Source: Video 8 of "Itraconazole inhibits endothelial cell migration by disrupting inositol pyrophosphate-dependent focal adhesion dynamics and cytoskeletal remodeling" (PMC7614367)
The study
The authors treat human endothelial cells and mouse embryonic fibroblasts with itraconazole and study focal adhesions, actin filaments and cell movement. They also compare wild-type fibroblasts with fibroblasts lacking IP6K1, a kinase that makes the inositol pyrophosphate 5-InsP7.

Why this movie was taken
It is one of four LifeAct movies covering wild-type and IP6K1 knockout fibroblasts, each with the solvent DMSO or with itraconazole. This one shows IP6K1 knockout cells given 3 µM itraconazole for 24 h. Cells express LifeAct-mScarlet (red), which labels actin filaments. Single panel, live confocal imaging on a glass-bottom dish. The methods state one picture per minute for 30 min; the file has more frames than that, so the time per movie frame is uncertain. No clock or scale bar is visible in the frames supplied.

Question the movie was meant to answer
How do actin filaments behave over time in cells without IP6K1 that have been treated with itraconazole?

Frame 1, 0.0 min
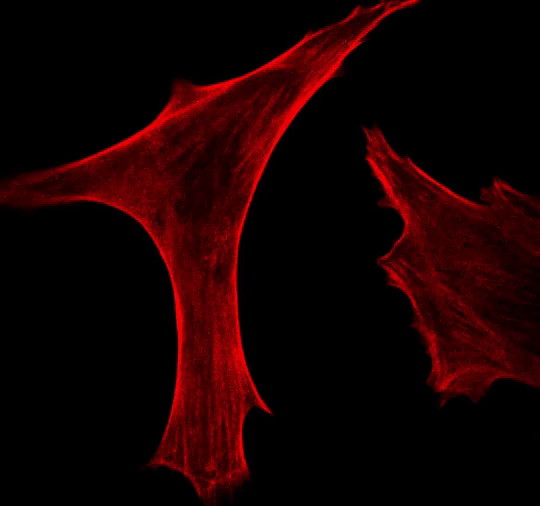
These fibroblasts hold their shape by pulling actin bundles against the dish. Actin filaments crosslinked with myosin II form contractile stress fibres, whose ends anchor at integrin-based focal adhesions, while new filaments polymerising at the membrane push out lamellipodia and spikes. Cells move when protrusion, adhesion, contraction and release turn over together. LifeAct-mScarlet binds filamentous actin, so it reports where filaments are concentrated, but not adhesions or tension directly. These cells lack IP6K1, so should make less 5-InsP7, and have had itraconazole for 24 h; the movie asks whether their actin still remodels, and only the companion movies can separate the drug's effect from the knockout's.

At the start, both cells are spread and keep organised filaments. The three-armed cell concentrates actin in smooth, inward-curving edge bundles strung between its extended arms, the shape expected of a contractile cortex pulling between a few firm anchorage sites. Finer parallel fibres run along its arms, and the broad end of one arm carries a ragged fringe, possibly a site of protrusion or of retraction. The neighbouring cell has dimmer, oblique internal fibres and a scalloped margin with small pointed tips, probably adhesion points separated by retracted or tensed membrane. One frame cannot tell which edges are advancing.

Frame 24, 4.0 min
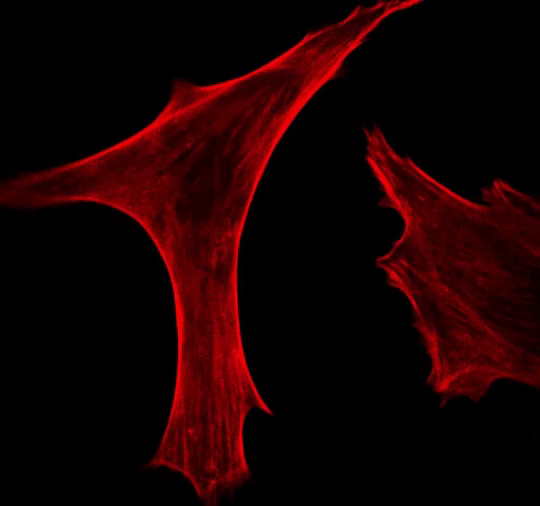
Both cells are holding a mechanical near-standstill: contraction of the actin bundles is apparently balanced by anchorage, so the outline neither advances nor collapses. The inward-curving edge bundles of the three-armed cell keep their curvature and attachment points. The ragged fringe at its broad end shows no clear net gain or loss, so it is not acting as a productive leading edge over this interval. The neighbour likewise keeps its scalloped bays and pointed tips, consistent with long-lived adhesions, although LifeAct cannot show those directly.

Inside, the actin is less fixed than the outline. Faint patches and small spots shift within the cell bodies, and a compact spot becomes distinct between the long fibres of the broad arm, perhaps a short-lived actin patch or a vesicle-associated cluster, though slight focus changes could contribute. A stable bundle can still exchange its subunits, which uniform labelling would hide, so a still outline does not mean frozen actin.

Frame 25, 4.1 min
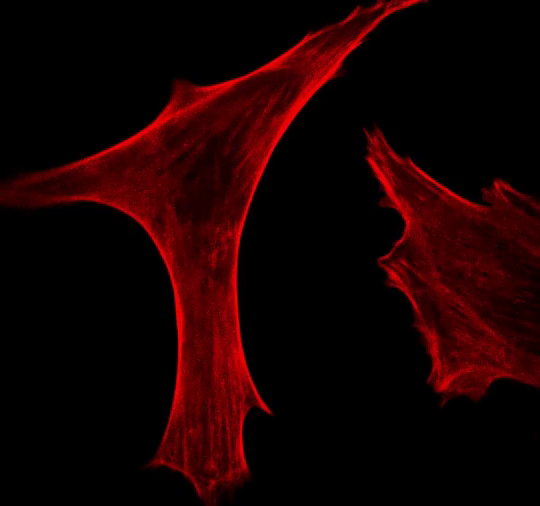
Neither cell visibly rebuilds its actin framework over this step, so the balance between contraction and anchorage continues. The labels differ by only 0.1 min, but an image held since 3.1 min is replaced here, so the step probably spans about a minute of real time. The neighbour holds its bays, pointed tips and the oblique bundles running inward from them, and the three-armed cell keeps its edge bundles and ragged end. This fits what is known of fibroblasts generally: stress fibres and their adhesions usually last many minutes. The stillness therefore cannot be credited to itraconazole or to the loss of IP6K1.

Inside the neighbour, the LifeAct signal is about 9% stronger, while the three-armed cell is if anything slightly dimmer. More filaments, more bound reporter or a slight tilt of the cell could do this; a change in illumination should have affected both cells. The compact spot noted earlier in the broad arm is already much less distinct, so it lasted only about two images; it may be a brief actin cluster or something moving through the focal plane.

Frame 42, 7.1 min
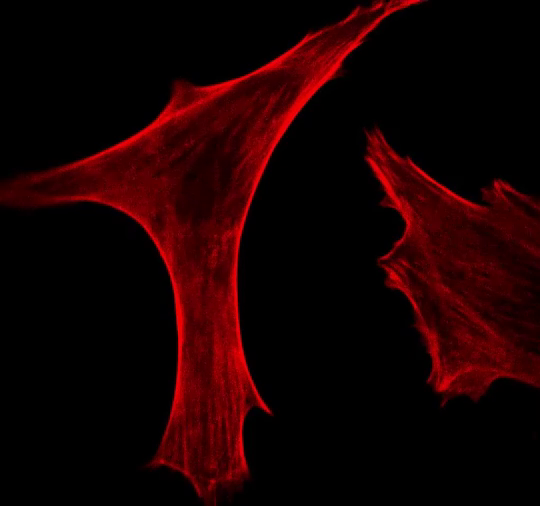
The two cells still hold contraction and anchorage in balance: over about three more labelled minutes the edge bundles, pointed tips and broad-arm end keep their positions. The ragged fringe flickers without net advance, so any assembly there is matched by disassembly or retraction.

The modest remodelling is internal. Where the broad arm joins the body of the three-armed cell, a cluster of small actin-rich spots and loops stays in place while its members blur and regroup, becoming less distinct by the end. That could be short-lived actin around vesicles or in the cortex, but a small focus drift would also soften them. The dim central zone beside it persists, probably where the nucleus displaces filaments. The parallel stress fibres on either side do not visibly break or merge, so the load-bearing network outlasts this finer actin.

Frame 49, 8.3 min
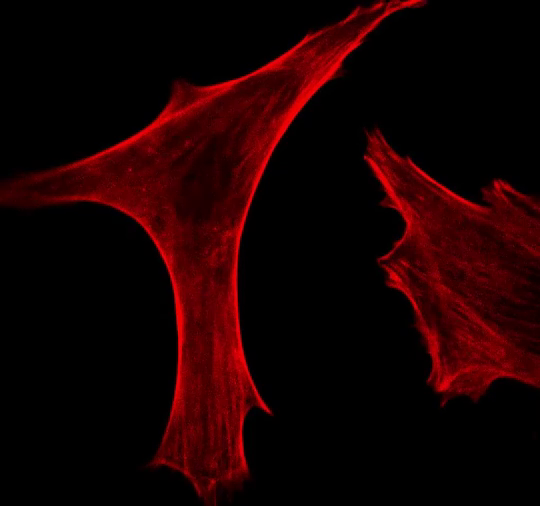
The neighbour gains LifeAct signal while both fibroblasts keep the same anchored, tensed architecture. Its interior is about 15% brighter at 8.3 than at 7.1 min, and the three-armed cell is slightly dimmer, so this belongs to one cell. The oblique fibres behind the scalloped margin keep their course. They are better read as the same bundles, more heavily labelled or lying closer to the focal plane, than as new stress fibres. Edge bundles, bays and pointed tips hold their positions in both cells, so any contraction is still matched by adhesion.

In the three-armed cell, a compact actin spot shows again near the end of the broad arm from 7.2 min and is gone by 8.3 min. It lies at the site that held a spot near the start, which hints at a favoured place for brief actin assembly, though one image cannot exclude a passing vesicle. The cluster of spots and loops where the broad arm joins the body is distinct again in the same place, so its earlier softening may partly have been focus. A recurring cluster beside the dim central zone fits actin around a local group of vesicles or organelles, but without a membrane marker that is a guess.

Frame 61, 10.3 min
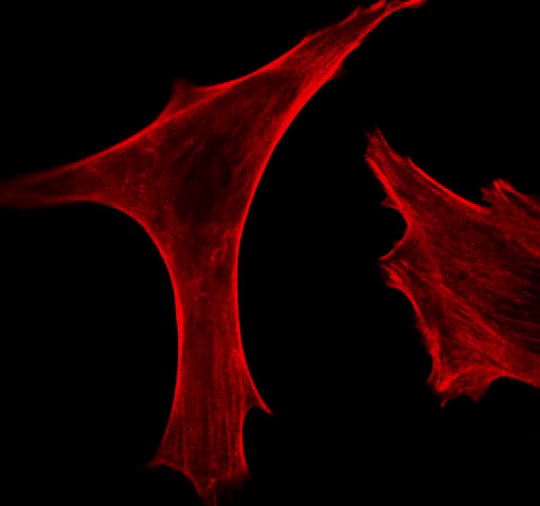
The fibroblasts' load-bearing actin stays anchored while smaller structures near it rearrange. Neither cell advances or releases an edge, and the broad arm's parallel fibres and the neighbour's oblique fibres keep their courses. The neighbour's interior gains about another 12% in LifeAct signal while the three-armed cell dims slightly, so filaments or reporter may be building up in that cell; a slow tilt remains possible.

In the three-armed cell, the cluster where the broad arm joins the body changes from scattered spots to elongated loops, and faint spots appear farther down the arm. Meanwhile, distinct spots in the upper body fade and a short curved filament becomes visible nearby. Some spots appear as others fade while nearby fibres stay sharp, so focus drift alone fits poorly. Actin on moving vesicles or in dorsal ruffles could probably do this.

At the neighbour's lower corner, the inward-curving arc looks less continuous, but its margin holds, so this is not clear disassembly. Texture changes come in steps about a labelled minute apart, so anything faster would be missed.

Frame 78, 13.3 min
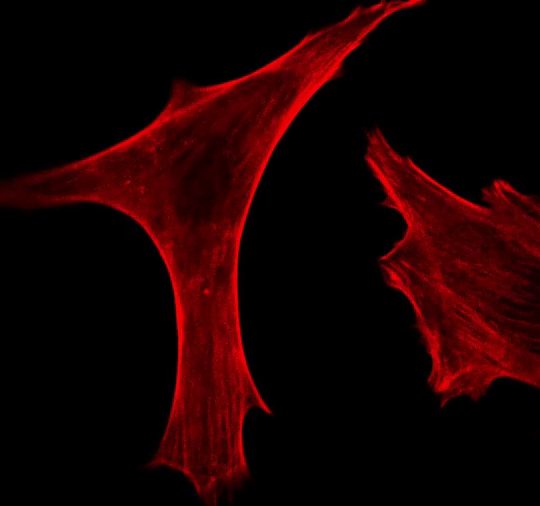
The three-armed fibroblast builds up one small actin focus in its broad arm while its load-bearing network stays put. A faint spot just below the junction with the body becomes compact by about 11.4 min, then stays in almost the same place and is more distinct from 12.4 to 13.3 min. That persistence makes local actin assembly more likely than a passing object, though slow vertical movement into focus could look similar. Branched actin, nucleated by Arp2/3 on a vesicle or at the ventral membrane, is one possible cause. In other cells, actin bursts at single endocytic pits usually last tens of seconds, so this longer-lived focus fits a larger vesicle or a podosome-like dot better, but that is a guess.

The neighbouring loops are clear at 11.4 min but soften by 12.4 min, when the focus is at its sharpest, so small actin structures here have separate lifetimes or heights. Both cells' edge bundles, pointed tips and stress fibres hold their positions, and the neighbour's earlier rise in signal pauses, so contraction still pulls on stable anchorage.

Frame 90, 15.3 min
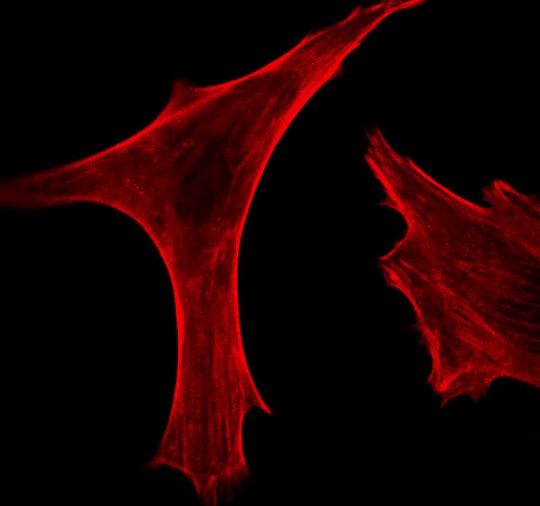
The three-armed fibroblast loses the actin focus it had built in its broad arm, while the stress fibres around it persist. The focus stays compact and in place until about 14.3 min, then is gone in the next image at 14.5 min and does not return, after three images as a distinct spot. It neither drifts away nor fades gradually. Either its filaments were severed and depolymerised, perhaps by cofilin, or the structure carrying them left the focal plane. A second spot, near the end of the arm, shows at 13.4 min and is fainter at 14.5 min, at almost the site where spots came and went earlier. The diffuse patch beside the lost focus and the arm's parallel fibres remain visible, which favours a local change over a focus shift.

Since the image updates only about once per labelled minute, the loss could have taken seconds or most of a minute. The neighbour begins to put out a fine, faint spike from the lower part of the margin facing the three-armed cell, visible by 14.5 min where none showed before. It is probably a young filopodium, though it could have tilted into focus. Elsewhere both cells' margins and bundles hold position, so these small changes do not disturb the balance between contraction and anchorage.

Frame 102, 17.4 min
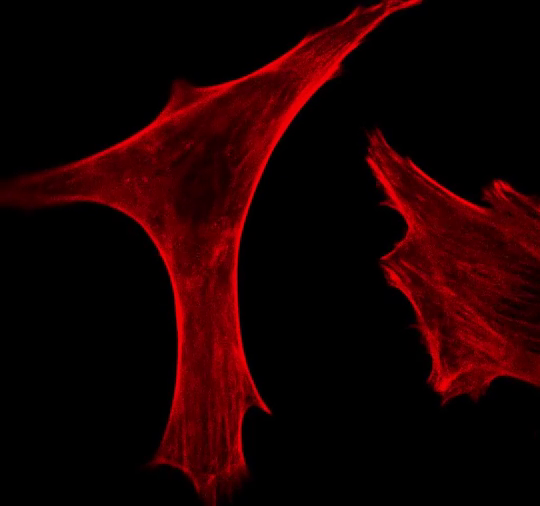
The fibroblasts keep their tensed stress-fibre framework anchored while small actin structures near it continue to come and go. In the three-armed cell, loops and short curved filaments where the broad arm joins the body stand out more clearly by 16.7 min and remain so at 17.4 min. They form in the same region as the earlier cluster, which makes a lasting local site of actin turnover more likely, perhaps around a group of vesicles or in dorsal cortex. Spots in the upper body also sharpen, however, so a slight change of focus may contribute.

Near the broad end, a compact spot is distinct from 15.5 to 16.4 min, then is gone. It brightens almost where a weaker spot had shown for the two images before, and close to where spots stood near 3 and 7 min. A site that keeps reappearing fits repeated local assembly better than unrelated passing vesicles, although an actin-coated body bobbing through the focal plane would also recur.

The neighbour's new spike persists at about the same length. Its oblique fibres look slightly better separated, but keep their course and anchoring tips, and neither cell moves a broad edge.

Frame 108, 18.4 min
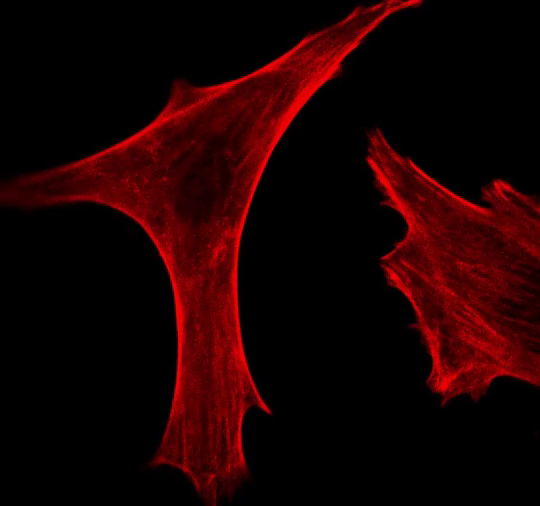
The two fibroblasts keep contraction and anchorage balanced at their main edges, and mainly finer actin changes. In the three-armed cell, the cluster where the broad arm joins the body stays in place and as bright as before, while its loops look less continuous by 18.4 min. Over the same interval, the small spots beside the dim central zone, toward the left arm, become slightly more distinct. The transverse actin band at the base of the broad end's ragged fringe dims by nearly a tenth, which could be filament loss or the thin end leaving focus. Small actin structures are probably turning over independently in these regions, though a slight focus shift could also favour one height over another.

In the neighbour, interior LifeAct signal is about 6% stronger. The short parallel fibres behind the lower scalloped margin look a little better separated, but do not lengthen, merge or change course. A narrow serrated flange becomes clearer along the outer side of its upper-arm bundle, and the spike lower on the margin persists, so small protrusions are forming while the tips and bays hold. The interval spans one image update, so it gives no rate of turnover.

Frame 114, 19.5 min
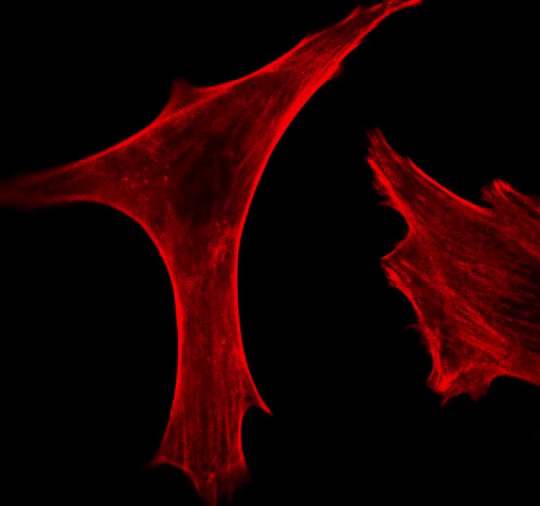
The fibroblasts' stress-fibre framework still holds its load, while small actin structures in the three-armed cell keep reorganising. Beside the dim central zone, toward the left arm, a few actin spots are now compact and hold nearly the same positions through 19.5 min. That persistence fits actin on slow or tethered organelles, or small cortical foci, better than vesicles crossing the focal plane quickly. Where the broad arm joins the body, the cluster stays put but looks more like separate spots than loops, and faint spots also show lower in the arm near its edge bundle. Local assembly and severing could produce this regrouping, but a slight focus change could also break loops into spots.

The neighbour's oblique fibres differ only in fine texture, and its bays and pointed tips persist. The spike on its lower margin reaches slightly farther out than a labelled minute before, continuing the slow lengthening that began near 14.5 min, which fits a growing filopodium. Its adhesions are probably still resisting contraction, with no broad edge advancing.

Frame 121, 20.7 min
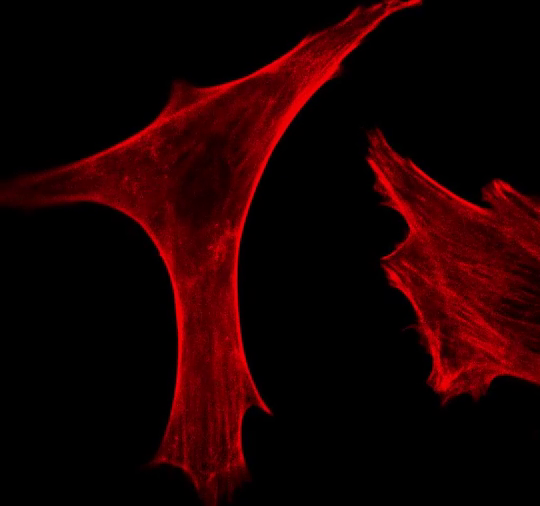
The neighbour extends its small spike while both fibroblasts keep their stress fibres anchored. The spike on the lower margin is longer, thinner and more curved by 20.7 min. Since it first showed near 14.5 min its tip has moved outward across bare dish, so it is probably a filopodium growing by assembly of a thin actin bundle. A retraction fibre fits poorly, because that would be left behind by a retreating margin rather than advance ahead of a still one. The adjoining bays, pointed tips and oblique fibres hold, so this gains the cell no ground.

In the three-armed cell, the smaller actin structures regroup again. The compact spots between the dim central zone and the left arm give way to a looser cluster by 20.5 min, and the spot nearest that zone is lost. This weakens my suggestion that they mark tethered organelles. Short-lived cortical foci or moving actin-coated vesicles now fit at least as well, though a small focus change could also blur them. The cluster where the broad arm joins the body persists, again with more joined than separate members, so that site outlasts its individual structures.

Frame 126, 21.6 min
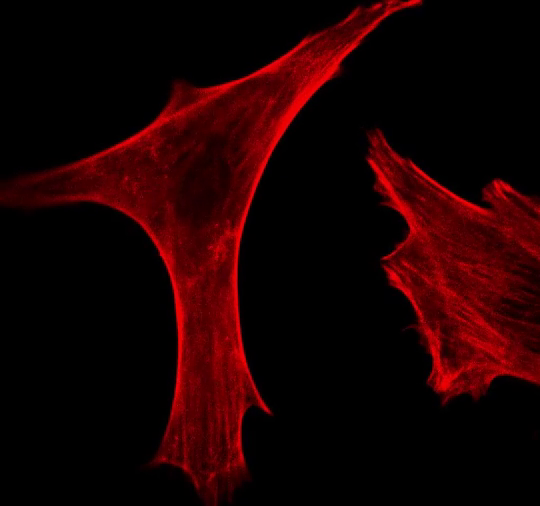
Neither fibroblast changes its actin over this labelled minute, even in the fine spots that usually regroup between images, so this is probably one acquired picture held over several movie frames rather than a pause in turnover. The neighbour's bays, pointed tips, oblique fibres and curved spike, and the three-armed cell's edge bundles, ragged end, junction cluster and looser spots toward the left arm, all match their state at 20.7 min.

The interval therefore cannot show whether the spike has stopped growing or whether small-scale turnover continues. Nor does the stillness reveal an effect of itraconazole or of losing IP6K1.

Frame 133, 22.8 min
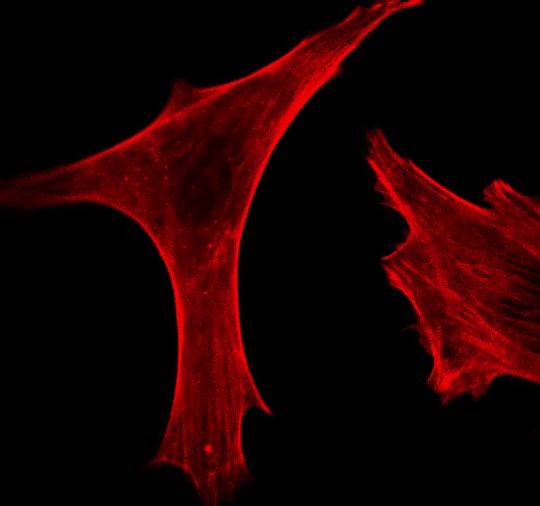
The three-armed fibroblast is concentrating actin in a new focus near the end of its broad arm, between stress fibres that stay put. Barely detectable at 20.7 min, a small spot is distinct by 21.7 min, and by 22.8 min it is somewhat brighter and covers about half as much area again in the same place. It strengthens over two image updates without moving along the arm, while the neighbouring fibres keep the same sharpness, so local filament assembly fits better than a passing vesicle or general focus drift. Arp2/3-driven branching on a vesicle or at the ventral membrane is a probable cause, but an actin-coated body rising into the focal plane could look the same.

Where this arm joins the body, another spot also appears by 21.7 min but is no stronger by 22.8 min, so the two sites do not change together. The ragged end beyond the new focus gains no ground, and the neighbour's tips and bays hold. Its curved spike keeps its length, so that filopodium has paused or is balanced by filament loss.

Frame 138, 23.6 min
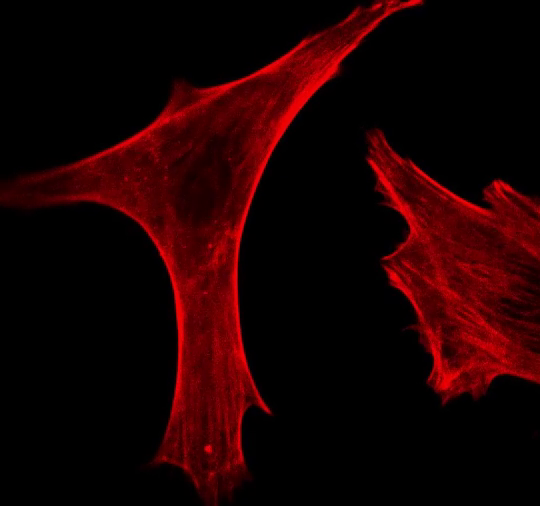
Neither fibroblast visibly changes over this stretch. The new actin focus near the end of the broad arm, the spots and loops where that arm joins the body, and the neighbour's bays, tips, oblique fibres and curved spike all match their state at 22.8 min. Even the finest texture is unaltered, so this is probably a single acquired picture held over several movie frames.

It therefore cannot show whether the focus has stopped building up, or whether filament assembly and loss now balance there. A vesicle passing through the focal plane also remains possible until the next image. Nor does the stillness show that adhesions are stable or that itraconazole or the loss of IP6K1 slows actin.

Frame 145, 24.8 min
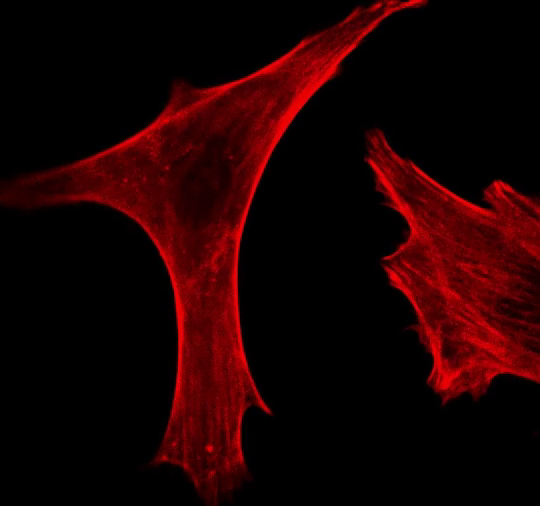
The actin focus near the end of the three-armed fibroblast's broad arm is probably past its peak. It keeps its size until about 24.7 min, then looks smaller and rounder at 24.8 min, still in nearly the same place between unchanged stress fibres. Filament severing and loss may now outpace assembly there, though a body tilting or sinking in the focal plane would look similar. A fainter spot appears beside it, near the arm's left edge, at 24.8 min. It may be a second assembly site or a vesicle coming into focus; one image update cannot tell which.

Where this arm joins the body, a distinct spot is gone by 23.8 min, and small spots show lower in the cluster by 24.8 min, while a spot beside the dim central zone sharpens. Gains and losses within one cell fit independent local turnover better than a uniform focus shift. Both cells' edge bundles, tips and bays hold, so this turnover leaves their anchorage intact.

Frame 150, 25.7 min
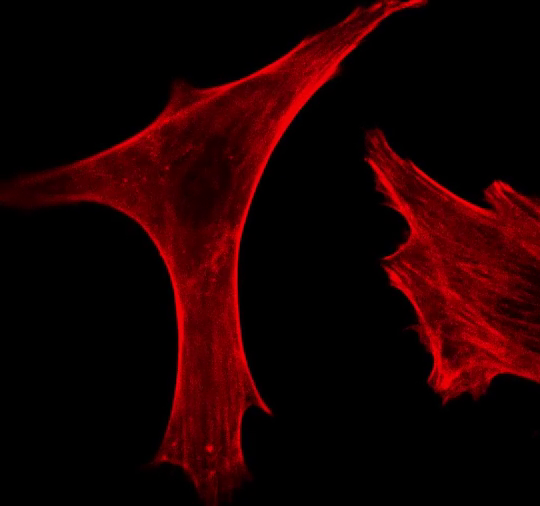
Neither fibroblast visibly changes its actin over this labelled minute. The three-armed cell's edge bundles, its broad-arm focus and the fainter spot beside it all match their state at 24.8 min, as do the neighbour's tips, bays and curved spike. Even the fine spots and loops that usually regroup between updates are unaltered, so this stretch probably shows a single acquired image held over several movie frames rather than a real pause in turnover.

It therefore adds no independent evidence that the focus is being dismantled or that the second spot is stable. My reading that the focus is past its peak still rests on one image update and should stay tentative. Stress fibres and adhesions probably continue to exchange subunits under load, but the movie cannot show that here, and this stillness says nothing about itraconazole or the loss of IP6K1.

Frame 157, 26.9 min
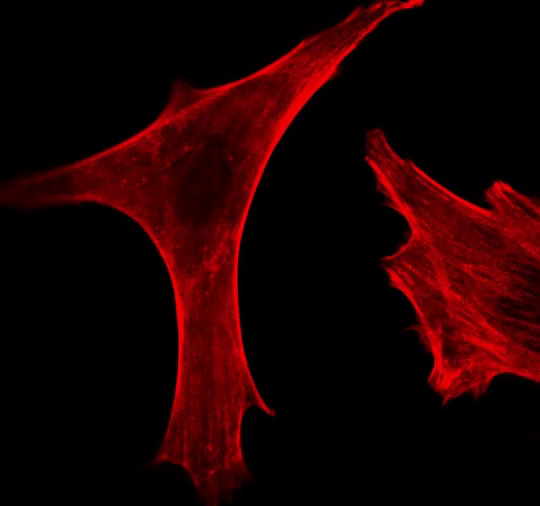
The three-armed fibroblast is dismantling the actin focus near the end of its broad arm, which supports my tentative reading that it was past its peak. The focus is smaller and slightly dimmer at 25.9 min, and at 26.9 min it has about half its former contrast, without moving along the arm. A small remnant is still there, so its decline is stepwise, unlike the earlier focus, which was lost in one update. Filament severing and depolymerisation outpacing assembly is a probable cause. The fainter spot near the arm's left edge lasts until about 26.7 min, then is lost. Spots beside the dim central zone also soften at the end, and the actin band across the broad end dims, so a body sinking out of focus or a small focus shift there may contribute, although the nearby stress fibres remain visible.

The neighbour remodels its upper tip: two separate spikes become joined by a blunt, rim-bright lobe by 26.9 min. Actin is probably filling the gap as a tiny lamellipodium or ruffle, but the tip does not move forward. The bay beside it draws in very slightly, and the oblique bundles keep their course, so both cells' load-bearing actin persists without either gaining ground.

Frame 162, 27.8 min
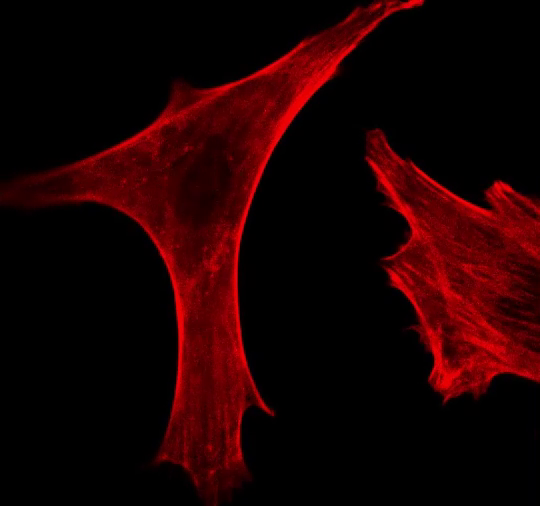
Neither fibroblast visibly changes its actin over this labelled minute. The three-armed cell's edge bundles, the cluster where the broad arm joins the body and the spots beside the dim central zone all match their state at 26.9 min. The neighbour's oblique fibres, bays, pointed tips and curved spike do too. Even the fine spots that usually regroup are unaltered, so, as at 25.7 min, this is probably one acquired image held over several movie frames, not a pause in actin turnover.

The shrunken focus near the end of the broad arm is still visible between the parallel fibres, so some filaments remain there or lie partly out of focus. This stretch cannot show whether disassembly continues, and it adds no independent evidence that adhesions are stable or that itraconazole or the loss of IP6K1 slows actin.

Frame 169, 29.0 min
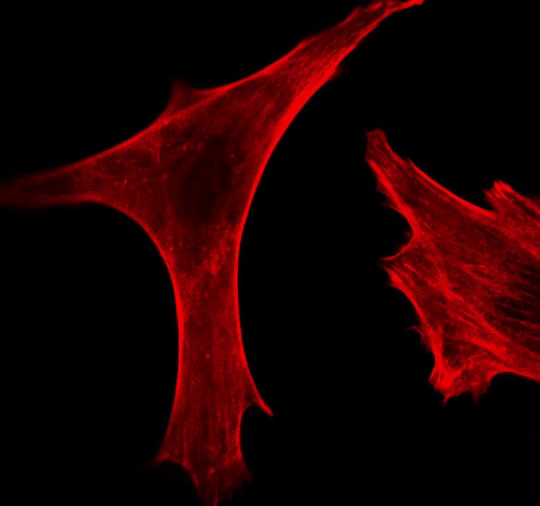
The three-armed fibroblast has now lost most of what remained of its broad-arm actin focus, so disassembly continued once the image updated. The remnant is still distinct at 27.8 min, is much weaker in the image that starts at 27.9 min and no longer stands out at 29.0 min, while the parallel fibres beside it keep their course. Severing and depolymerisation are the likely cause, although a body sinking out of focus would finish the same way. It took about two labelled minutes to build up and about four to go, so assembly and loss may have been controlled separately.

Where this arm joins the body, the loops become a more diffuse, spotted patch in the same place, and a faint new spot shows farther down the arm at 29.0 min. That spot rests on one image update and could be a passing vesicle.

The neighbour's oblique fibres differ only in fine texture, and its upper tip keeps the blunt lobe. Both cells' edge bundles and pointed tips hold, so small actin structures turn over without loosening the anchored framework.

